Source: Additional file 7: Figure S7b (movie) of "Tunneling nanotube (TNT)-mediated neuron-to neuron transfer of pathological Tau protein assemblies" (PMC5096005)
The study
The authors use cultured mouse neuronal CAD cells and rat primary cortical neurons to examine tunneling nanotubes (TNTs, thin actin-containing membrane bridges between distant cells) and whether they have any relation to Tau, the protein that aggregates in Alzheimer's disease.

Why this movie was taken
It is the particle-tracking version of live imaging of Tau fibrils in CAD cells. Cells carried a lentiviral GFP-actin vector and, 48 h after infection, were incubated for 6 h with 1 µM recombinant human Tau (1N4R) fibrils labelled with ATTO 568, then washed. Imaging was by spinning disk confocal, 63× oil lens, single focal plane. This file is one greyscale panel; white is most likely the fibril label, but the channel is not stated for this movie. The red circles and line are an overlay from the ImageJ tracking plugin (mtrack), not fluorescence. Frame interval and scale are not given for this file, and no clock or scale bar is visible in the frames supplied.

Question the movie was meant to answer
Does labelled Tau fibril material in TNTs change position over time, and if so, along what path and how fast?

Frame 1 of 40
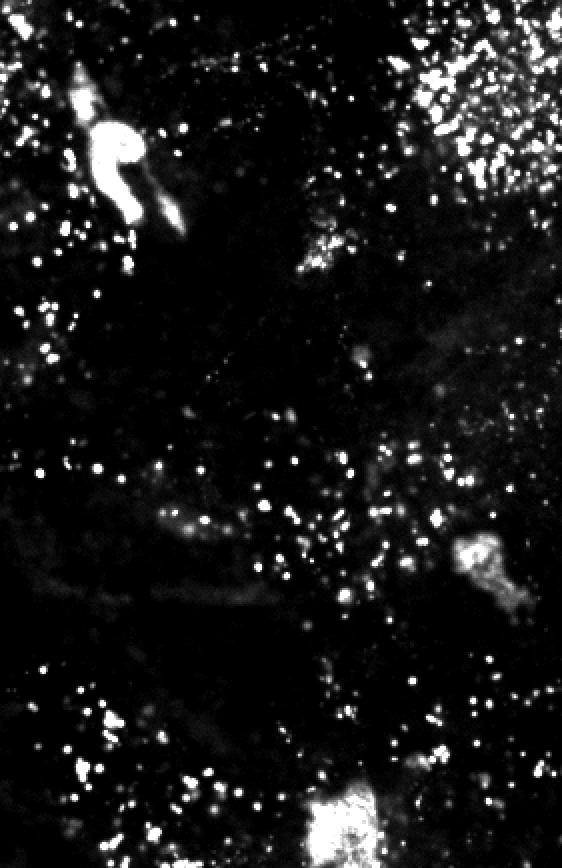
CAD cells, a mouse neuronal line, have had six hours to take up recombinant Tau fibrils and have then been washed, so most of the fibril load should now be either inside cells or stuck to their surfaces. In other work, cells take up Tau fibrils by endocytosis after binding heparan sulphate proteoglycans (PMC6851098), and CAD cells hold another amyloid, α-synuclein, mostly in lysosomes (PMC8291706). That fits the discrete puncta here. The puncta crowd into patches, densest in one at the upper right, that are cell bodies, separated by darker gaps. The large, saturated curved body and the irregular bright masses are more likely fibril clumps or label-laden debris than single vesicles.

Neighbouring cells can be joined across such gaps by TNTs, thin actin-containing bridges. Actin is not shown in this panel, but the study's actin and Tau recording of this same field shows one straight, thin actin process crossing the dark gap, from the edge of the central cell to a pointed, actin-rich corner of the neighbouring cell, where a cluster of fine Tau puncta sits. A few dim puncta already lie on it, so it is a TNT candidate. The puncta between the central and lower patches lie instead in a broad actin-rich zone where two cell edges meet. One frame shows where Tau is, not whether it moves.

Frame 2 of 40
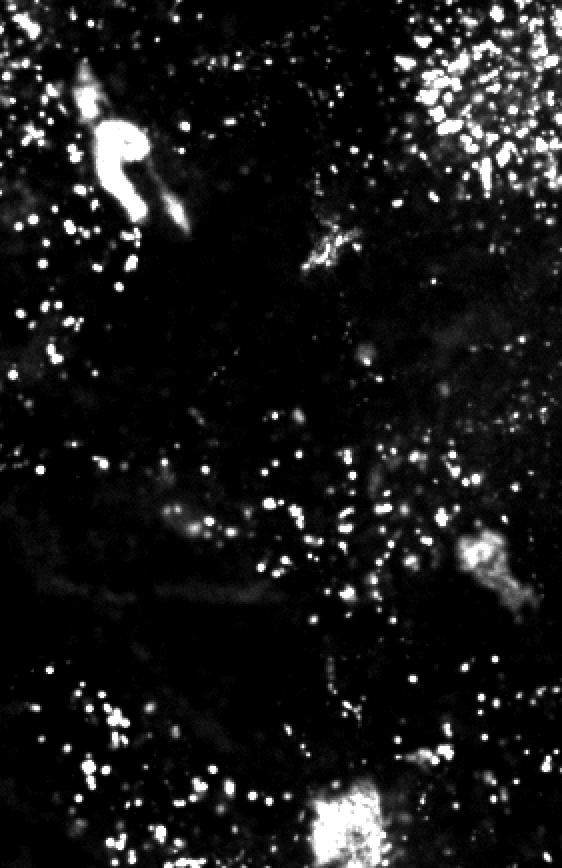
Inside the CAD cells, the Tau-bearing compartments are being shuffled locally. The large fibril masses keep their shapes and shift slightly together with most puncta, so that shared displacement is drift and should be discounted. Beyond it, some puncta near the curved mass change their spacing: a loose ring beside it becomes a compact cluster, and a few spots appear, vanish or take new positions. Short, mixed displacements like these suit endosomes or lysosomes jostling in cytoplasm with occasional motor-driven steps, though movement through the single focal plane would also make spots come and go. The inert behaviour of the big masses supports their being aggregates or debris.

Directed movement is already under way in the dark gap: the foremost dim Tau punctum on the thin actin process advances about two of its own diameters beyond drift, toward the fine-punctum cluster, while the one behind it moves less. Between the central and lower patches, faint Tau puncta form a narrower, more linear row, but this lies over the broad actin-rich zone between two cells rather than on a thin free bridge. No track is drawn.

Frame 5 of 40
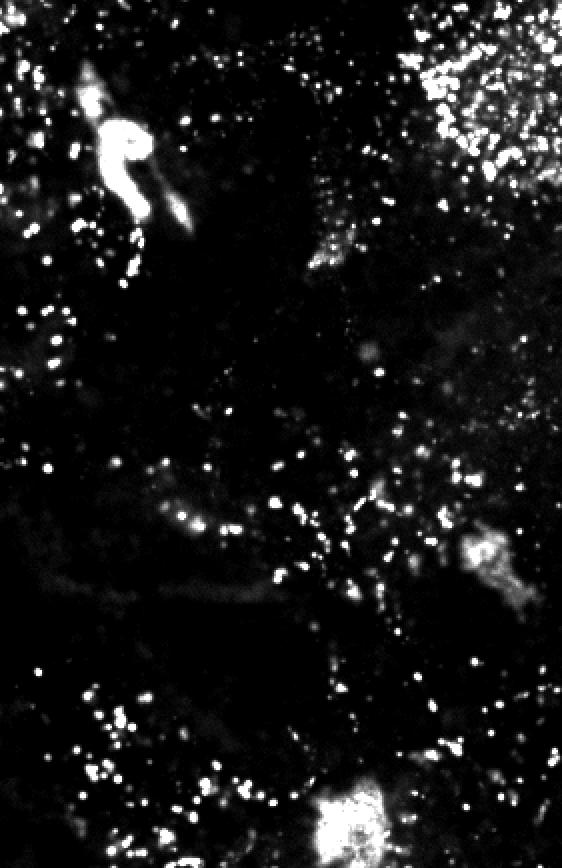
Tau is being carried along the thin actin process in the dark gap: its foremost dim punctum advances about three of its own diameters over three frames, always toward the fine-punctum cluster, while the brighter pair of spots behind it creeps the same way and a larger punctum stays at the process's base on the central cell. Different speeds on one line suit separate cargoes better than a process sliding as a whole.

In the row between the central and lower patches, the upper part stays in place while a loose group at its lower end compacts and shifts toward the central patch, in steps that seem to shrink, by more than the shared drift. This would fit motor-driven vesicles slowing or pausing inside the actin-rich zone where the two cells meet. The group changes shape as it goes, however, so I can't be sure the same puncta are being followed.

In the central patch, two separate puncta draw together into one compact spot, probably by endosomes docking or fusing, although overlap below the resolution limit would look the same. The upper-right patch looks more crowded, but a focus change could explain that. No track is drawn, and without a frame interval speed remains unmeasured.

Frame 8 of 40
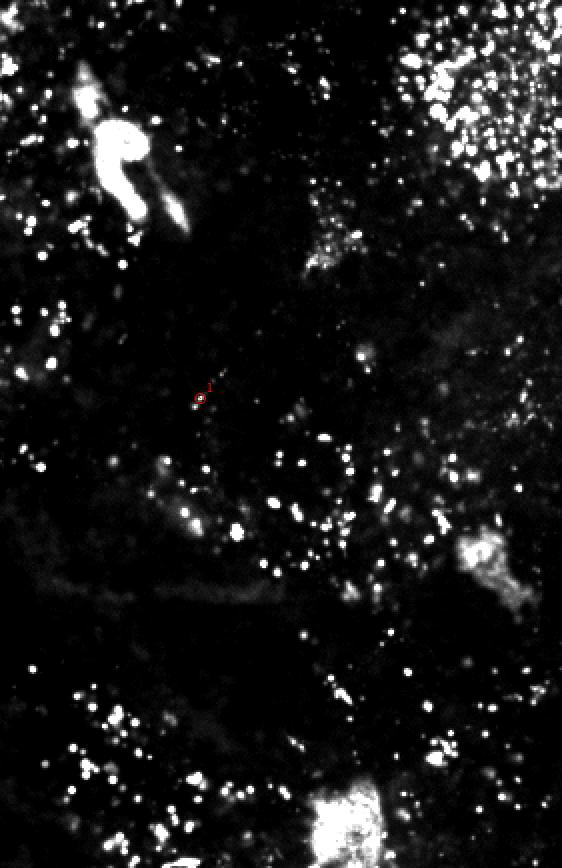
A Tau punctum at the central cell's end of the thin process now starts track 1. One frame earlier a single brighter punctum sat at this base; now there are two of similar brightness, so the tracked punctum most likely separated from its close partner rather than appearing from nowhere, as two cargoes leaving a shared compartment, or parting after overlap, would. Their fainter neighbours line up obliquely ahead on the same actin process. The nearest slips back slightly, while the foremost dim punctum gains another two diameters or so toward the fine-punctum cluster, so Tau here is already moving even though the track's single marked position gives neither direction nor speed.

Below the curved mass, a chain of Tau puncta first loosens and extends away from it; then its outer end loses its bright spots, leaving dim, blurred ones. That suggests outward-moving compartments, probably motor-driven, although puncta in the upper-right patch look larger at the same moment, so a focal shift may contribute.

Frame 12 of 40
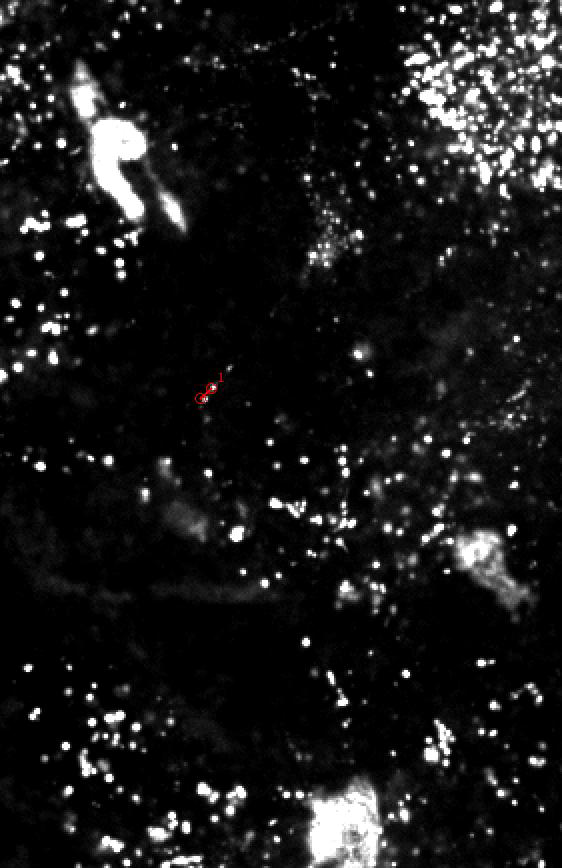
Tau in the dark gap is now making net progress along a line. Over four frames the tracked punctum advances obliquely by a few of its own diameters, away from the curved mass and broadly toward the upper-right patch. This runs against the small drift of the large masses, so it is real movement. The trailing partner and the faint spots ahead shift the same way, with the pair spreading slightly. That could be several cargoes carried by motors along a shared thin process, perhaps a TNT, or the process itself sliding or being pulled with fibrils attached.

In the row between the central and lower patches, the compact group pulls apart into a looser chain, so it was probably several separate Tau carriers or fibrils rather than one lasting clump. Nearer the central patch, two small puncta separate, one moving toward that patch and the other away. Such opposed motion argues against drift or flow and suits independent transport, though neither punctum's support is visible.

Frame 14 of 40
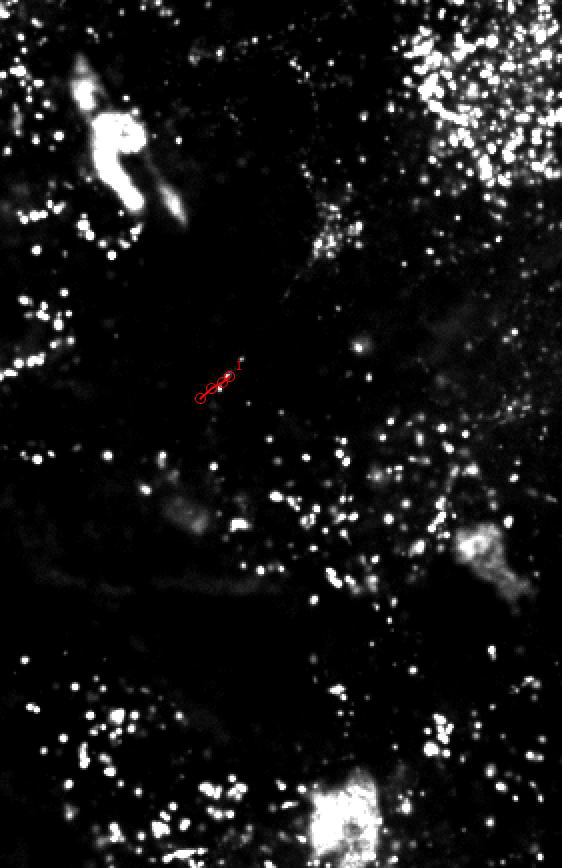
Three Tau puncta now advance almost in step along the thin process. The tracked one gains about one of its own diameters per frame, its trailing partner keeps a constant spacing, and the fainter spot ahead moves only a little less, so the gap to it barely narrows. All three also shift sideways together, and the actin process in the companion recording swings the same way as its base slides along the central cell's edge. A moving support therefore explains part of this interval, and the steps alone do not show independent transport; the dimmest punctum, farther ahead, still moves faster than these three, which a rigidly sliding process would not allow. The large masses drift partly along this path too, so the raw track overstates the motion.

In the row leading to the lower patch, the foremost punctum, if it is the same one throughout, travels to the edge of the central patch, faster in the second step, while those behind stay clustered. Such separation suggests independent transport, with some carriers paused. Below the curved mass, puncta regroup from a chain into an arc, perhaps along a cell edge.

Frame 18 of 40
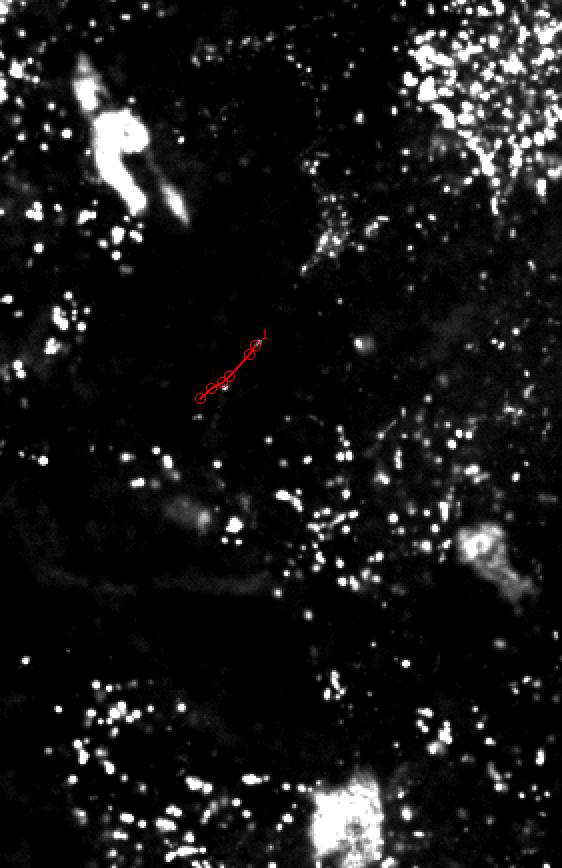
The tracked Tau makes the fastest run seen so far, and the track loses it. In one frame the bright punctum leaps about seven of its own diameters and catches the fainter spot ahead, where the combined signal equals the two added together. In the next a spot nearly as bright as the original appears about fifteen diameters farther on, then reaches the tail of the fine-punctum cluster and stops. The spot left under the marker has only about half the original brightness, matching the fainter one, so the original most likely overtook it and the track now follows the slower carrier; a new spot rising into focus is a less likely alternative. A carrier passing another on one line, at very different speeds, fits motor-driven cargo and not a sliding process. The marked, dimmer carrier then only creeps.

The trailing partner first slips back, then creeps forward and stops near the process's base. The path runs to the cluster, whose tail faces it, and the companion recording shows the actin process linking the two.

Toward the lower patch, the Tau group only rearranges, while its foremost punctum backs slightly from the central patch and stalls.

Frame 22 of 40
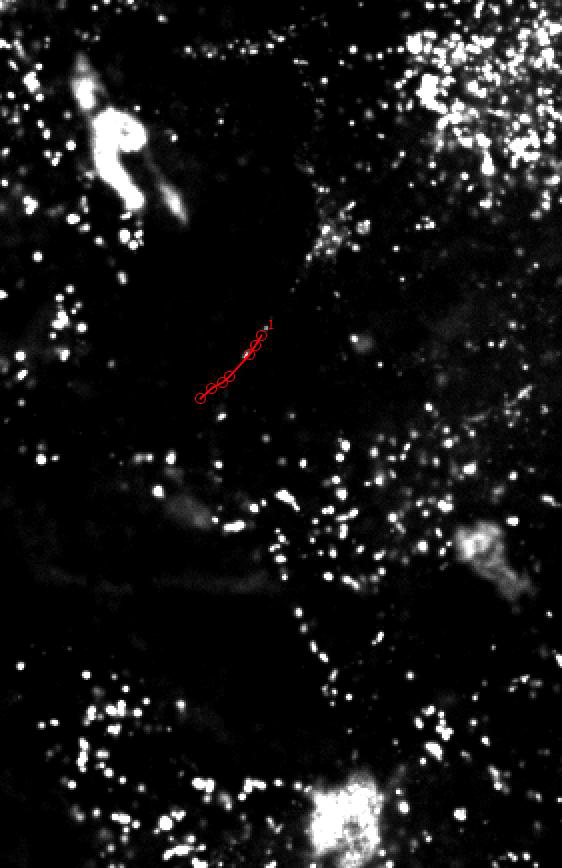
The Tau carriers in the dark gap share a track but move along it independently. The marked, dimmer punctum only creeps ahead, while the bright trailing partner stays put for two frames, jumps about five of its own diameters along nearly the same line, then takes a shorter step behind it. A rigidly sliding process would have moved both together. Fainter puncta between the marked one and the cluster also shift forward, and the bright carrier that stopped at the cluster's tail edges farther in. All of these lie on the thin actin process in the companion recording, so the link between the two cells is real, although whether it is open at either end is unknown.

Toward the lower patch, the compact Tau group strings out, mostly in one frame, into a chain reaching the edge of the central patch, where more puncta now line up. This suits vesicles spreading along a track inside the central cell's broad, actin-rich extension rather than along a TNT. An elongated punctum leaves the central patch in the opposite direction on a separate line, so bulk flow is unlikely.

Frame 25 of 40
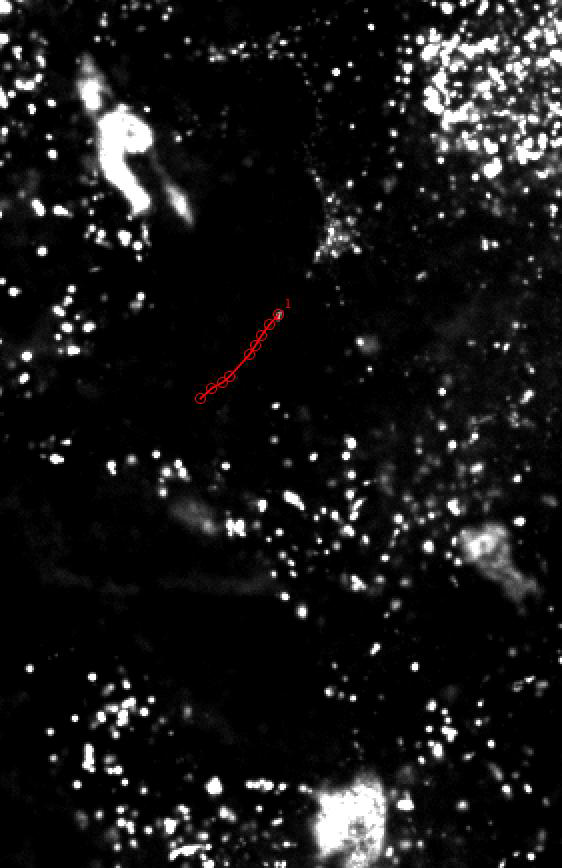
The Tau carriers in the dark gap advance unevenly. The bright trailing partner jumps almost up to the dimmer, marked one, then stalls while that one edges forward; in the last frame a single, slightly elongated spot lies farther along. The two have probably overlapped, although one may have left focus. The large masses shift sideways and partly along the path in that step, so drift accounts for roughly half of the apparent last advance, and the real gain is about one punctum diameter.

The cluster's tail looks shorter because the carrier that had stopped there has merged into the cluster, leaving a dimmer punctum outside it. The actin process still spans the gap in the companion recording, so the link has not been lost. Fine puncta also trace an arc from the cluster along the gap's border; that arc follows the neighbouring cell's margin, whereas the track crosses open space.

Toward the lower patch, the Tau chain largely empties within one frame, leaving an elongated spot beside the central patch that later resolves into few puncta. Carriers may have converged there quickly, or the chain may have left the focal plane; this sampling can't separate the two.

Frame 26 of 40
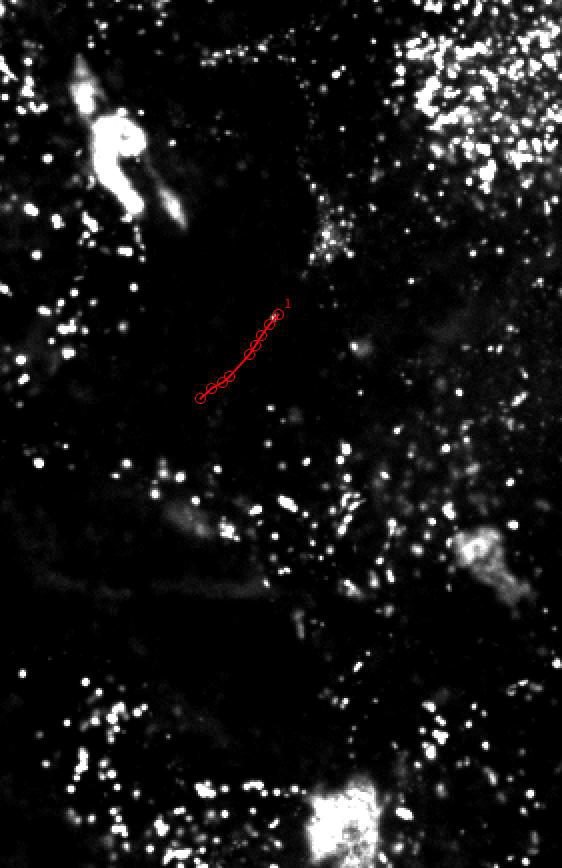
The marked Tau is paused. Its spot now sits just behind the last marker, but the large masses shift the same way by a similar amount, so the apparent step back is drift rather than reversal. The track gains no new point, as in its earlier pauses. The spot is bright and compact, and the partner has not reappeared as a separate punctum, so the two probably still overlap, with fusion or loss of one from focus left open. A dim spot still lies between them and the fine-punctum cluster on the actin process.

Elsewhere Tau compartments keep moving independently. Below the curved mass, two touching puncta seem to part within one frame, one toward the mass and the other, now dimmer, away, as bidirectional motor transport of endosomes or lysosomes could produce.

Beside the central patch, the bright elongated Tau spot becomes a dimmer streak reaching slightly toward the lower patch. It may be moving outward or leaving focus, so last interval's inward convergence looks less secure.

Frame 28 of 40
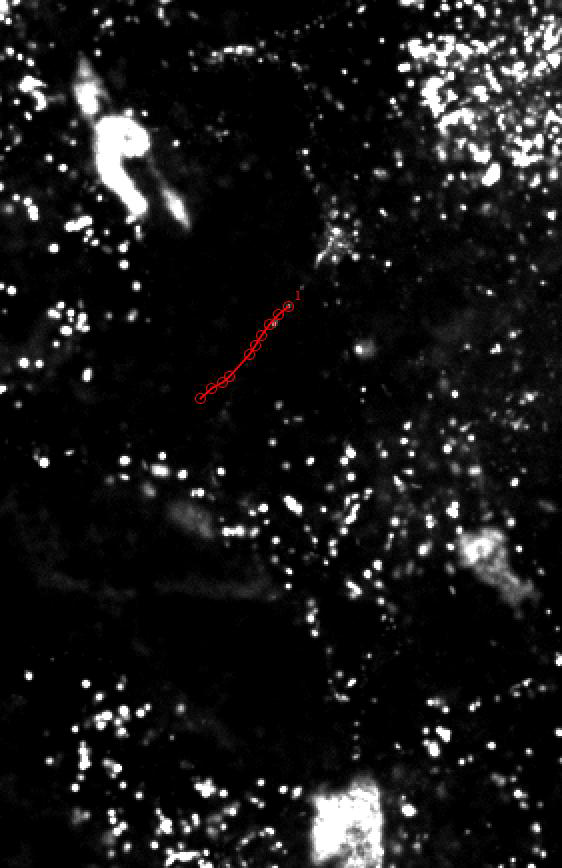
The marked Tau moves on again after its pause, and two carriers are distinguishable. The brighter one lies behind the track's end while a separate, dimmer one advances about three of its own diameters toward the fine-punctum cluster. The large masses drift only slightly, less than a tenth of that distance along the path, so the lead's forward motion is real. The rear spot, corrected for drift, stays put or slips back slightly. With the brighter carrier still behind and the dimmer one still ahead, as before they met, they had overlapped rather than fused, and they still move independently, as motor-driven cargoes would.

The cluster's tapered tail is sharp again and points at a faint spot just beyond the track, in line with the actin process.

Toward the lower patch, Tau puncta form a chain from the central patch again, mostly within the last frame. Carriers may have spread outward along the central cell's extension, or they may have re-entered focus.

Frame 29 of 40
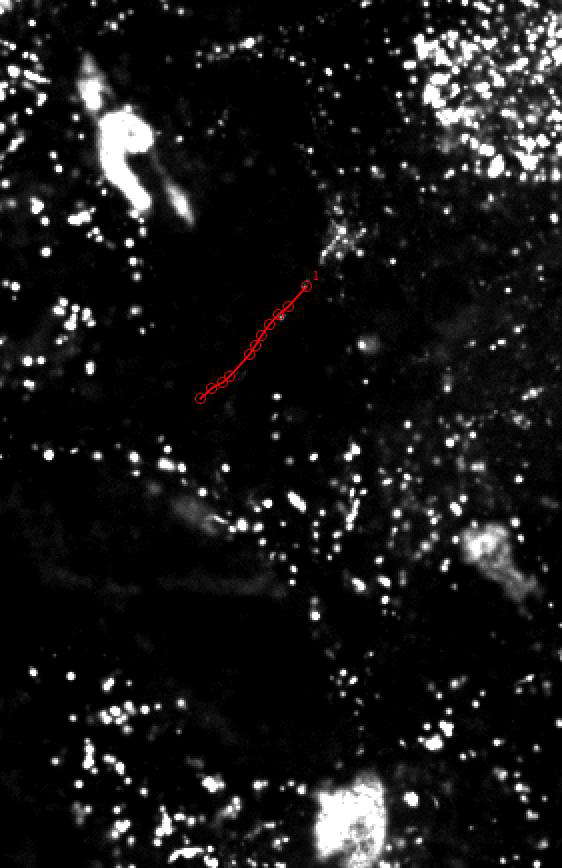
The lead Tau carrier makes one of its fastest steps, nearly four of its own diameters toward the tapered tail of the fine-punctum cluster. The large masses drift the same way this time, but account for only about a fifth of the displacement, so a real forward jump remains. It ends just short of the faint spot ahead, which is still visible as a dim shoulder in front, and it keeps its own brightness, more than twice that of the faint spot. A switch of target is therefore unlikely here; the carrier has most likely run up to another punctum on the same track, as motor-driven cargo could. The rear spot moves little beyond drift, so the carriers still behave independently.

Toward the lower patch, Tau thins out just beyond the central patch and gathers farther along, by outward transport or a focal change. This row remains inside the zone where two cell edges meet, not on a free bridge.

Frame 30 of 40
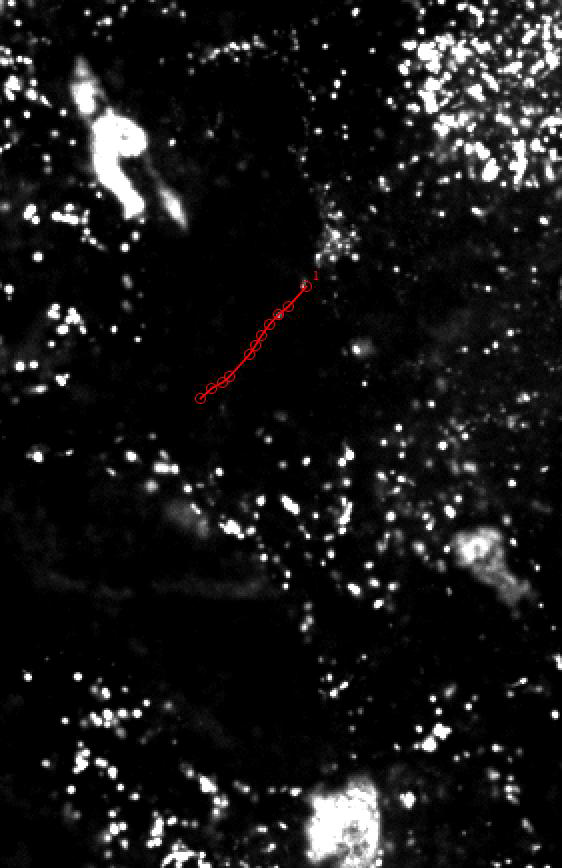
The two Tau carriers in the dark gap edge forward together rather than jump. Both spots hold almost the same position while the large masses and the fine-punctum cluster shift sideways and backward relative to the path. Corrected for that, each gains roughly one of its own diameters toward the cluster, with the spacing between them almost unchanged. Similar small motor steps could do this, but so could a shared support that doesn't follow the drift, so this interval alone doesn't show independent transport. The lead spot persists beside the last marker, so its jump was not a momentary false detection. No new track point is added. The cluster's tail looks shorter and more granular, though still close to the lead.

Below the curved mass, the middle Tau puncta dim, lengthen along their chain and change spacing, as vesicles moving or leaving focus would. Toward the lower patch, the faint outer puncta become fewer and the chain thins again, so it gives no secure evidence of transport.

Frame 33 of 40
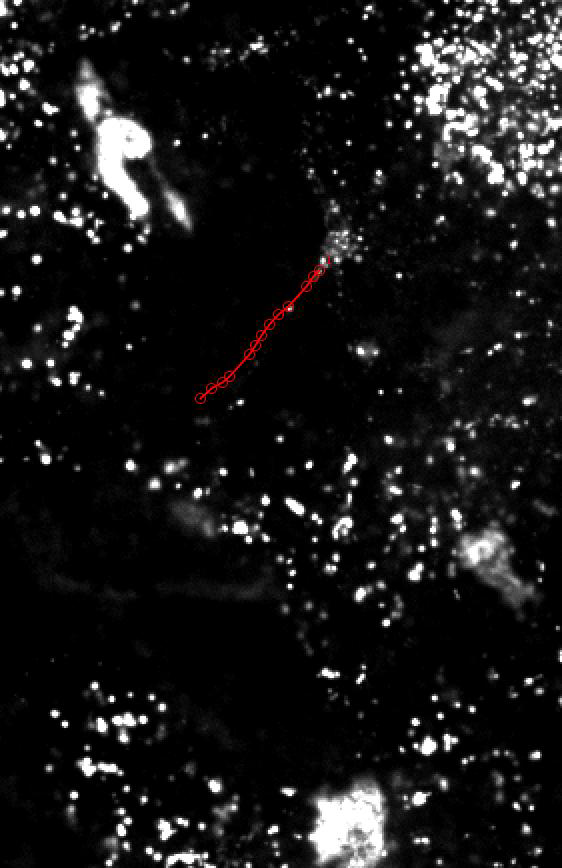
The marked Tau closes in on the fine-punctum cluster by small steps rather than another jump. It barely moves at first, then the tracker adds two forward points of about one to two punctum diameters each, the first against part of the shared drift, and the spot ends beside the cluster's tail. Its brighter rear companion also advances, but by roughly half as much after drift correction, so the gap between them widens. That favours independent transport over a sliding shared support, though a stretching support remains possible. The tail belongs to an actin-rich corner of the neighbouring cell, but contact with it does not show entry into that cell. Near the start of the path several puncta also appear; they lie at the central cell's margin, by the process's base, and may be approaching it or coming into focus.

Toward the lower patch, a bright Tau group just beyond the central patch gives way to puncta spaced farther out, which then gather near the middle of the row. This sequence suggests outward carriers, but they change shape and dim, blurred spots remain behind, so focal change could contribute.

